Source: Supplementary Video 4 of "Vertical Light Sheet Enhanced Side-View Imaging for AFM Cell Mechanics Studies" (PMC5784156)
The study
The authors combine an atomic force microscope (AFM) with vertical light-sheet illumination and a 45° micro-prism, so that a living cell is imaged from the side, in the plane of the applied force, while force is recorded.

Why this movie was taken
It is a compression measurement with synchronized force and image data. A fibronectin-coated bead (about 5 µm) on an AFM cantilever is lowered onto a live SKOV3 human ovarian cancer cell on a polyacrylamide gel. Upper panel: greyscale side view, up is away from the gel; Vybrant labels membrane and SYTO 83 (nucleic acid dye) labels the nucleus, both shown in the same grey channel. The bead comes from above. Image width 20 µm. Lower left: force (nN) against time (s) during indentation; the black dot marks the current frame. Lower right: force during the later retraction, with no matching images here. Images were taken at 50 frames per second; the dot runs from about 6.5 to 8.8 s.

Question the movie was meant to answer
How do the cell membrane, cytoplasm and nucleus behave as the bead presses on the cell, and how does this relate to the measured force?

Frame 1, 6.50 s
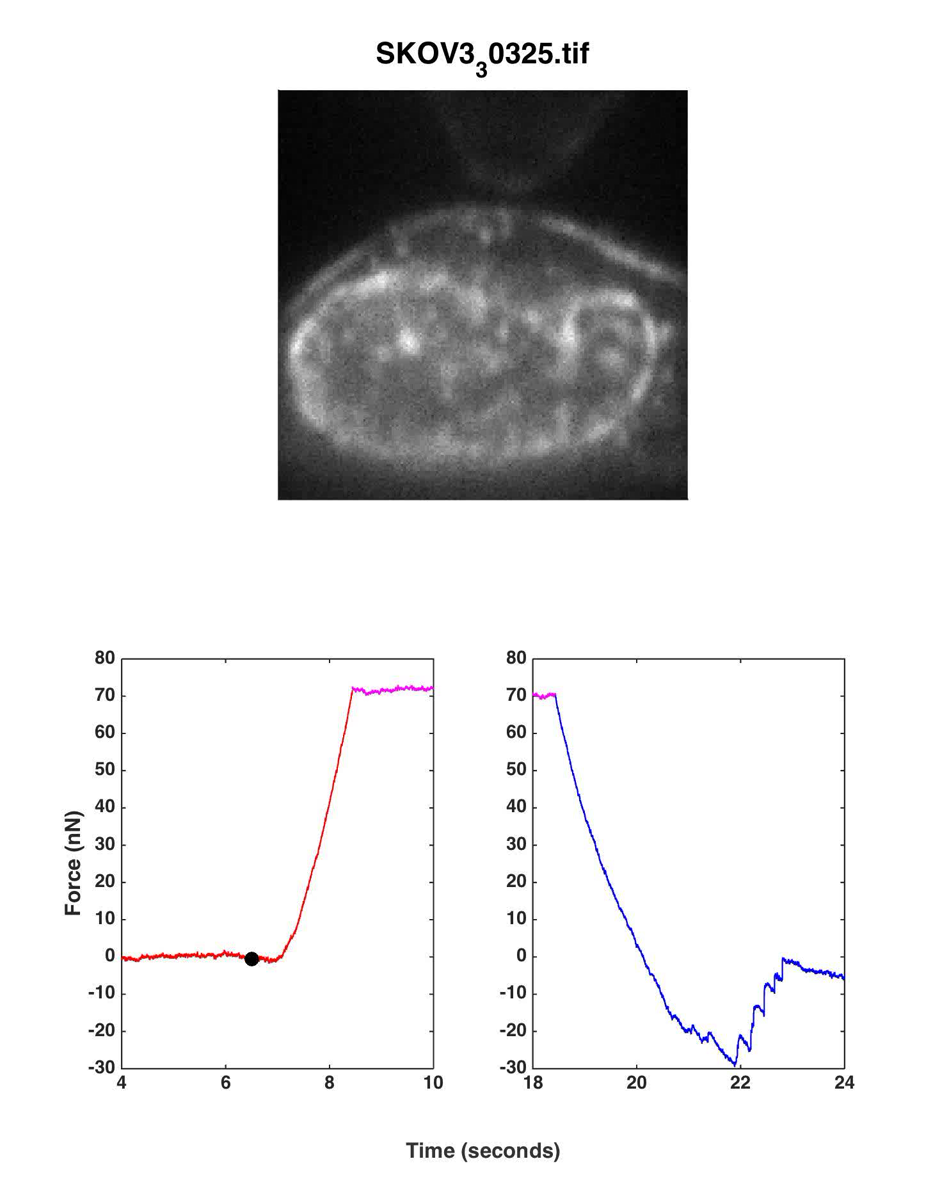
This SKOV3 cell is at rest and still unloaded: the fibronectin-coated bead hangs roughly 1 µm above its apical membrane, and the force sits at zero. The membrane forms a smooth dome, presumably held in shape by the actomyosin cortex beneath it, which is unlabelled here. Below lies cytoplasm, about 5 µm deep under the bead but only 3-4 µm over the nuclear shoulders, containing a few labelled puncta that are probably vesicles or other internal membranes. The nucleus fills about two-thirds of the cell's height and nearly the whole 20 µm field. Its bright rim probably combines nuclear-envelope membrane with peripheral nucleic acid, though the shared grey channel cannot separate them. A deep fold beneath the bead sets off a lobe on one side, so this envelope is already creased before any load; bright internal spots could be nucleoli, since SYTO dyes also bind RNA, or further infoldings.

In other cells, the cortex resists shallow indentation, cytoplasm flows and dissipates load, and the stiffer nucleus, supported by lamins and chromatin, resists deeper compression. The experiment asks how these layers deform in turn as force rises. Fibronectin can also bind integrins, so contact may become adhesive; the negative forces on the later retraction trace are consistent with that.

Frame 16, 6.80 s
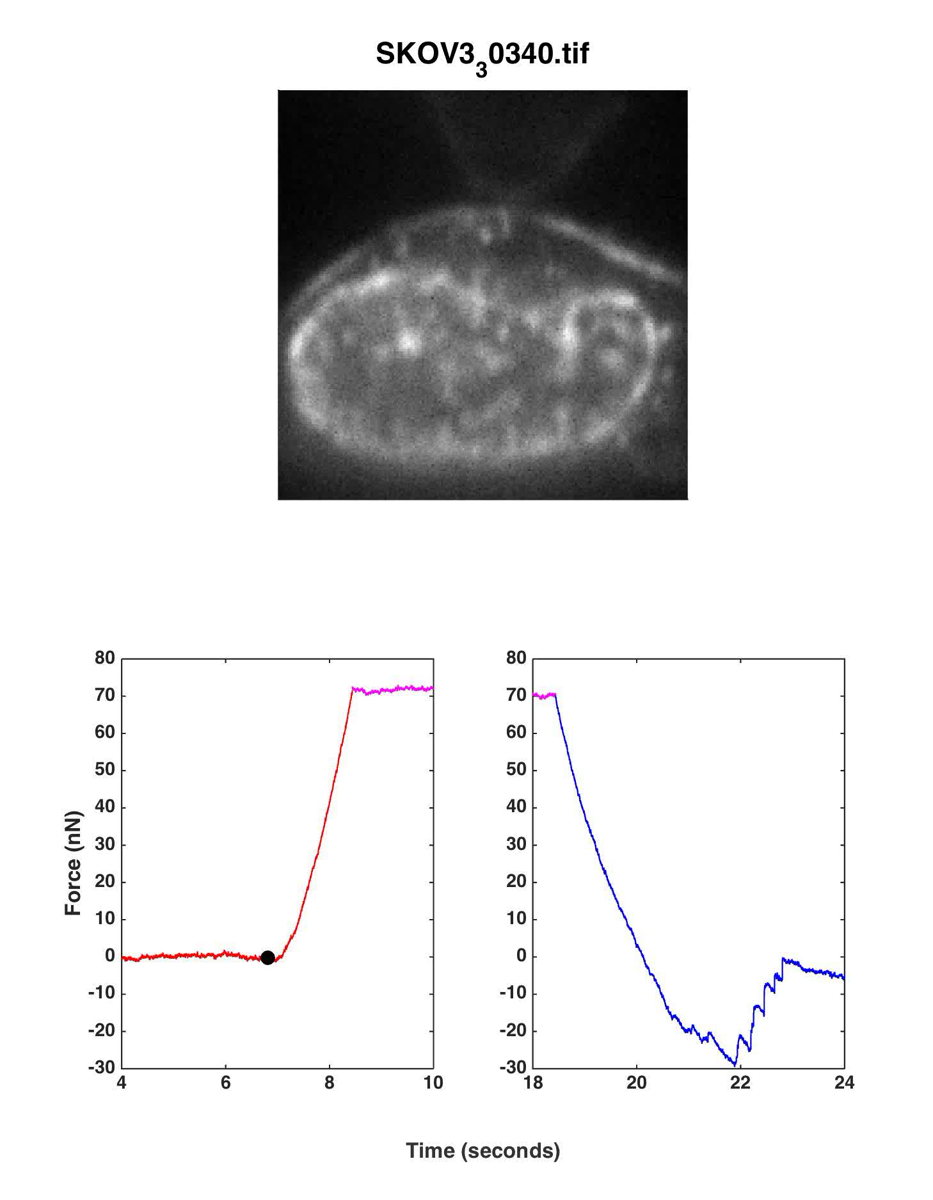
The SKOV3 cell is still mechanically at rest, even though the bead has come down by roughly half a micron and now sits at, or just short of, the crown of the apical membrane. The dome has not flattened or dimpled, the puncta beneath it hold their places, and the nuclear rim, fold and internal spots are unchanged. Force stays near zero, with its steep rise beginning only after about 7 s, so fluid squeezed out ahead of the bead is not visibly pushing the cortex in.

The remaining gap is close to what the optics can resolve, so a first light touch cannot be excluded. An unlabelled glycocalyx or fine surface protrusions could already bridge it, probably too soft to register at this force scale. The stillness also gives a useful baseline: over 0.3 s the nucleus and cytoplasm show little spontaneous movement, so displacements that follow the force rise can be attributed mainly to load.

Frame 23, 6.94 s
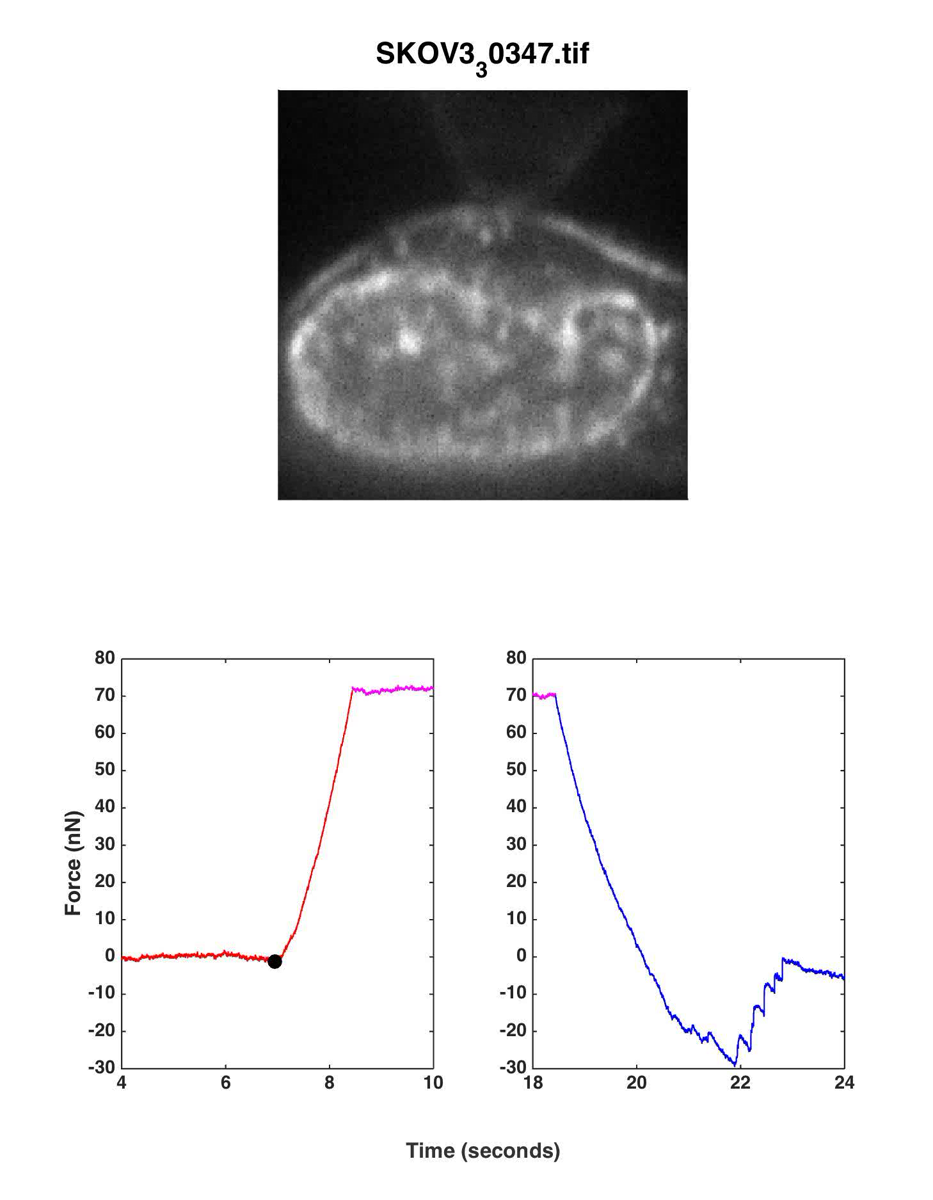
The SKOV3 cell is at the threshold of loading: the bead's lower edge now merges with the apical membrane just beside the crown, yet the cell is not measurably resisting it. The dome keeps its curvature, the puncta beneath it stay put, and the nuclear rim, fold and internal spots are unchanged, so neither cortex nor cytoplasm has visibly passed load down to the nucleus.

Force sits about 1 nN below zero, just before its rise. If real, this slight dip could mean weak attraction as fibronectin meets the cell's glycocalyx or first receptors. However, it is close to the baseline wander and no membrane is seen drawn up toward the bead, so drift or noise explains it equally well. Firm integrin adhesion usually takes seconds or longer to strengthen, so little is expected this early. If the bead is touching, the surface is probably yielding by less than the optics can resolve.

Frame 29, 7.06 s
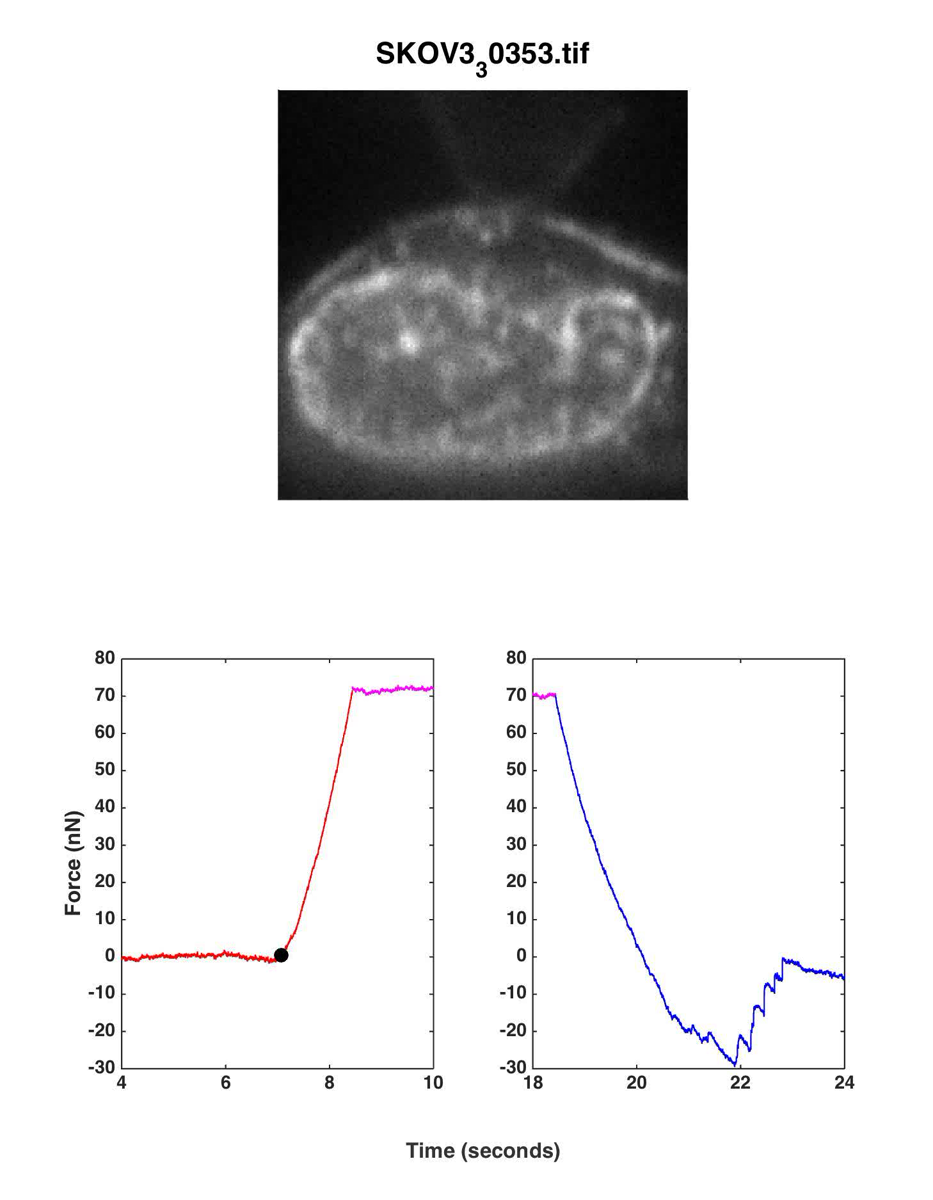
The SKOV3 cell has begun to push back: force climbs steadily from about 1 nN below zero to just above it, the first sustained rise out of the baseline. The earlier dip is therefore best treated as the contact baseline, making the load now roughly 1-2 nN. The apical surface under the bead is probably yielding by only a few tenths of a micron at most, because the dome shows no clear dimple and the puncta just below it stay in place.

Resistance this early most likely comes from the actomyosin cortex bending and stretching under a small contact patch, with the glycocalyx and nearby cytoplasm also compressing; none of these can be separated here. The nuclear rim, fold and internal spots do not move measurably, and cytoplasm still separates the nucleus from the bead. Measurable force thus appears before visible nuclear deformation, although displacements below the optical resolution could already be reaching the nucleus.

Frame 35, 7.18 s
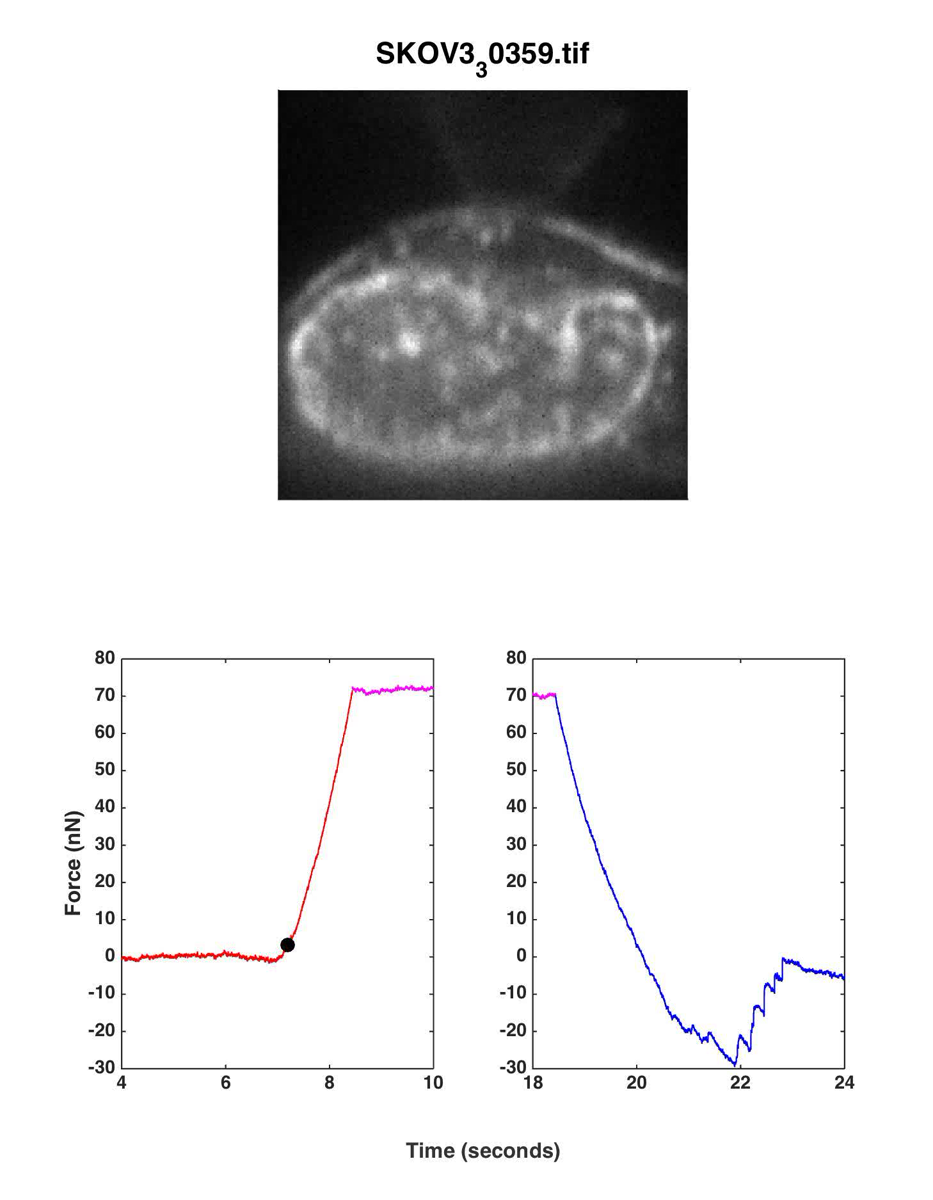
The SKOV3 cell is resisting harder, and even this light load already reaches its nucleus. Force rises steadily at about 25 nN/s, from about 0.5 to 3 nN, or roughly 4 nN above the contact baseline. Averaged over neighbouring frames, the puncta beneath the crown have sunk by about 0.07 µm, the fold floor and nearby nuclear rim by 0.03-0.05 µm, and the small lobe by about 0.03 µm. The lower nuclear rim has moved by only 0.01-0.03 µm. These shifts are tiny, but each exceeds the cell's movement before contact, and they fade with depth as expected of load passed downward through a continuous body.

The bead is travelling at about 1.8 µm/s, so it has moved down several times further than the puncta. Something soft at the surface must be taking up most of that travel, probably glycocalyx, fine protrusions and bending cortex within a small contact patch; in other cells such a pericellular coat compresses before the cell body does (PMC9943889). Viscous or poroelastic resistance from cytoplasm that has little time to drain may add to the force. Sinking of the cell into the gel is not clearly detectable yet.

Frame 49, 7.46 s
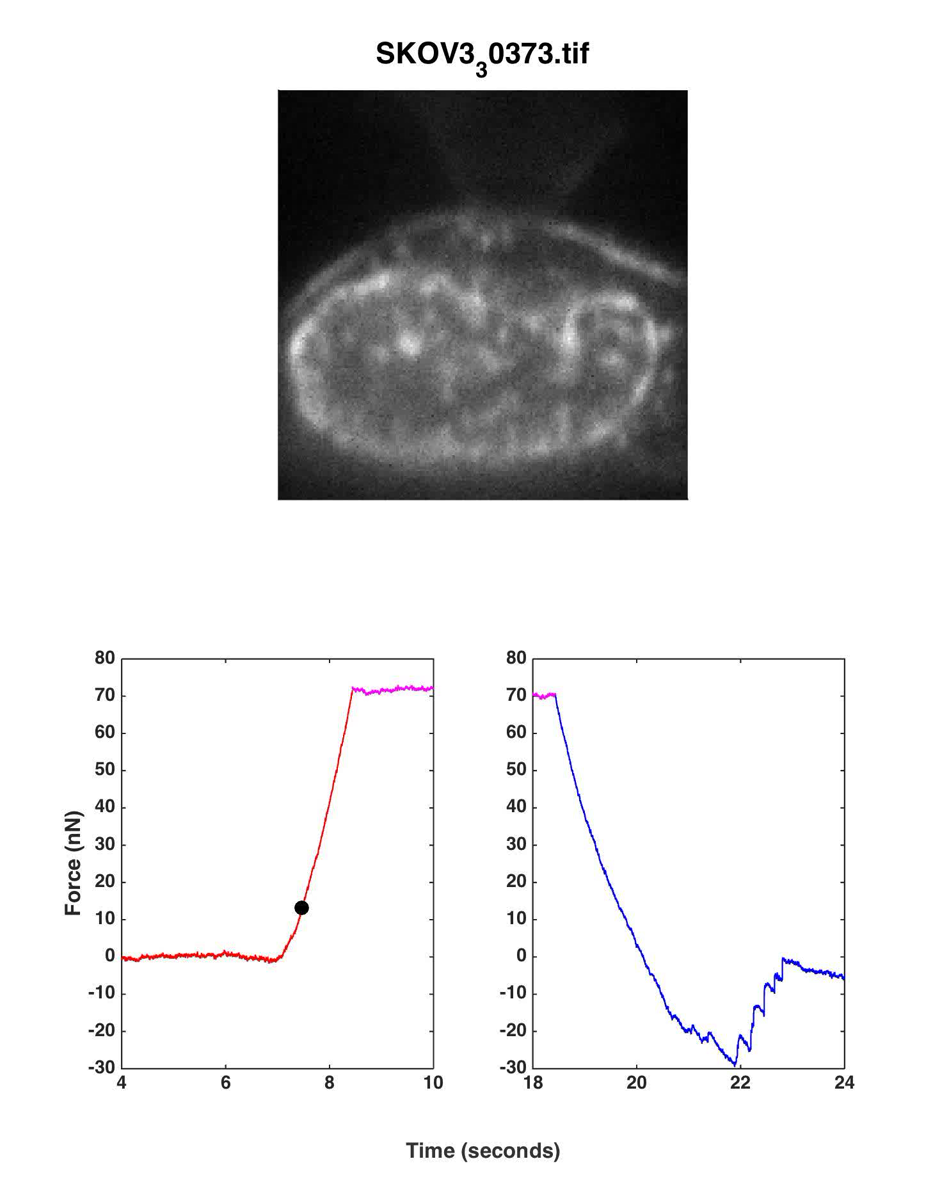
The SKOV3 cell changes from soft to firmer resistance in this interval. Load rises from about 4 to 14 nN above the contact baseline, but not smoothly: near 7.35 s, at roughly 9 nN above baseline, the rate doubles from about 25 to 50 nN/s within a few hundredths of a second, although the bead does not speed up. The crown becomes broader and flatter, lower by 0.3-0.4 µm, and the puncta beneath it begin to sink faster, by about 0.2 µm over the interval. The likeliest reading is that a soft superficial layer, perhaps glycocalyx, membrane reserve and slack cortex, has been compressed, so bead travel now drives the cell body more directly.

The nucleus shares in this. By now its upper rim beside the fold has descended by about 0.11 µm since contact, the fold floor by 0.14 µm and the lobe by 0.09 µm, against 0.03-0.07 µm along the lower rim. It has thus been compressed slightly and widened by about 0.07 µm. This began before the change in force rate, so that change does not mark first nuclear contact. Large blebs or bulging flanks, which would mark displaced cytoplasm, are not seen.

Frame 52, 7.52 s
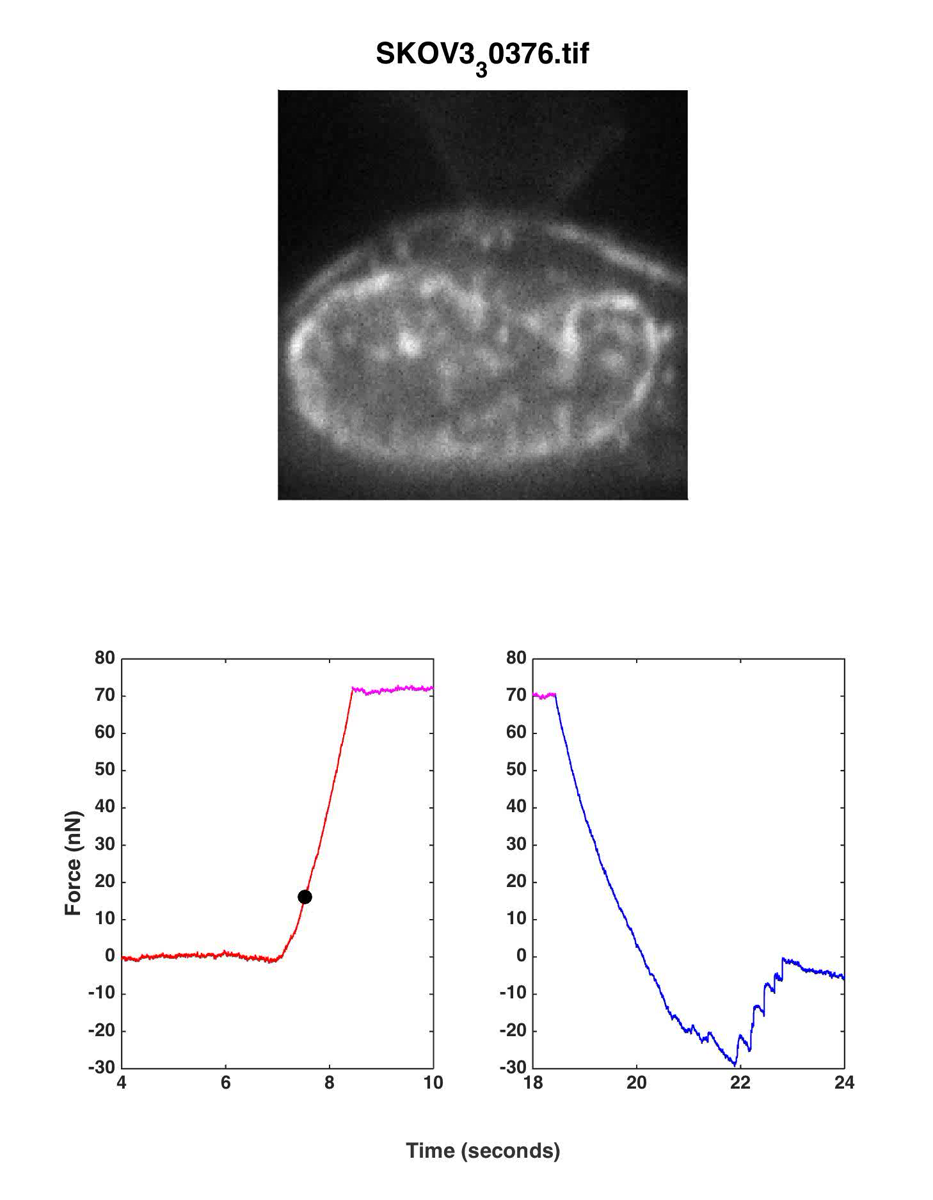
The SKOV3 cell keeps loading with only a very small further change of shape: in 0.06 s, force climbs smoothly from about 13 to 16 nN, or roughly 17 nN above the contact baseline. The bead advances by about 0.1 µm at its present 1.5-1.6 µm/s. The puncta beneath the crown sink by about 0.05 µm and the nuclear rim and fold by about 0.02-0.03 µm, so cytoplasm and nucleus both take a share even of this step, although single frames scarcely show it.

The slope stays near 50 nN/s, with no drop that would suggest the cortex giving way or the bead slipping. Cortex, cytoplasm and nucleus are therefore probably being compressed as one continuous, viscoelastic body. Strain in the softer cytoplasm above the nucleus is larger than strain within it: since contact, about 0.15 µm of the cytoplasmic depth between puncta and fold has been lost, compared with about 0.09 µm of nuclear height, although the nucleus is much the taller.

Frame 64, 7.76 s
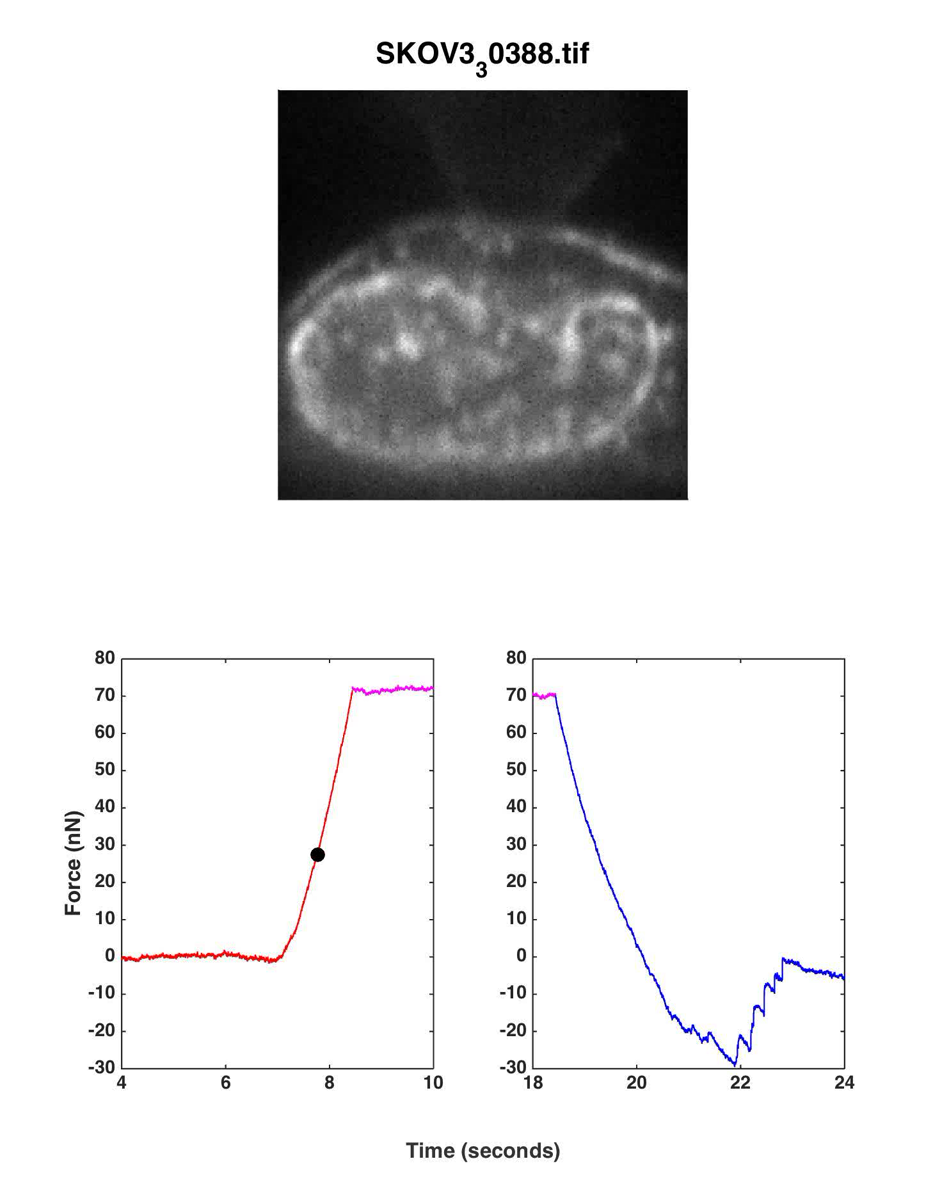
The SKOV3 cell gives way further under the bead, and its nucleus is clearly being compressed with it. The crown sinks by roughly 0.4 µm and its puncta by about 0.3 µm, staying close beneath the membrane. The upper nuclear rim beside the fold and the fold floor each descend by 0.12-0.14 µm, more than the small lobe at about 0.08 µm, while the lower rim sinks by only 0.03-0.05 µm. Since contact the nucleus has lost about 0.17 µm of its roughly 9 µm height and gained a similar 0.14 µm in width, as a body resisting volume loss would. Load is passed through cytoplasm that still separates bead and nucleus.

Force rises from about 16 to 27 nN at a nearly constant 45-50 nN/s. A sphere on a uniform elastic body should steepen, so this almost straight stretch hints that something yields or relaxes as contact widens: cortex, draining cytoplasm or the nucleus itself. No abrupt drop or bleb suggests rupture or cortical detachment.

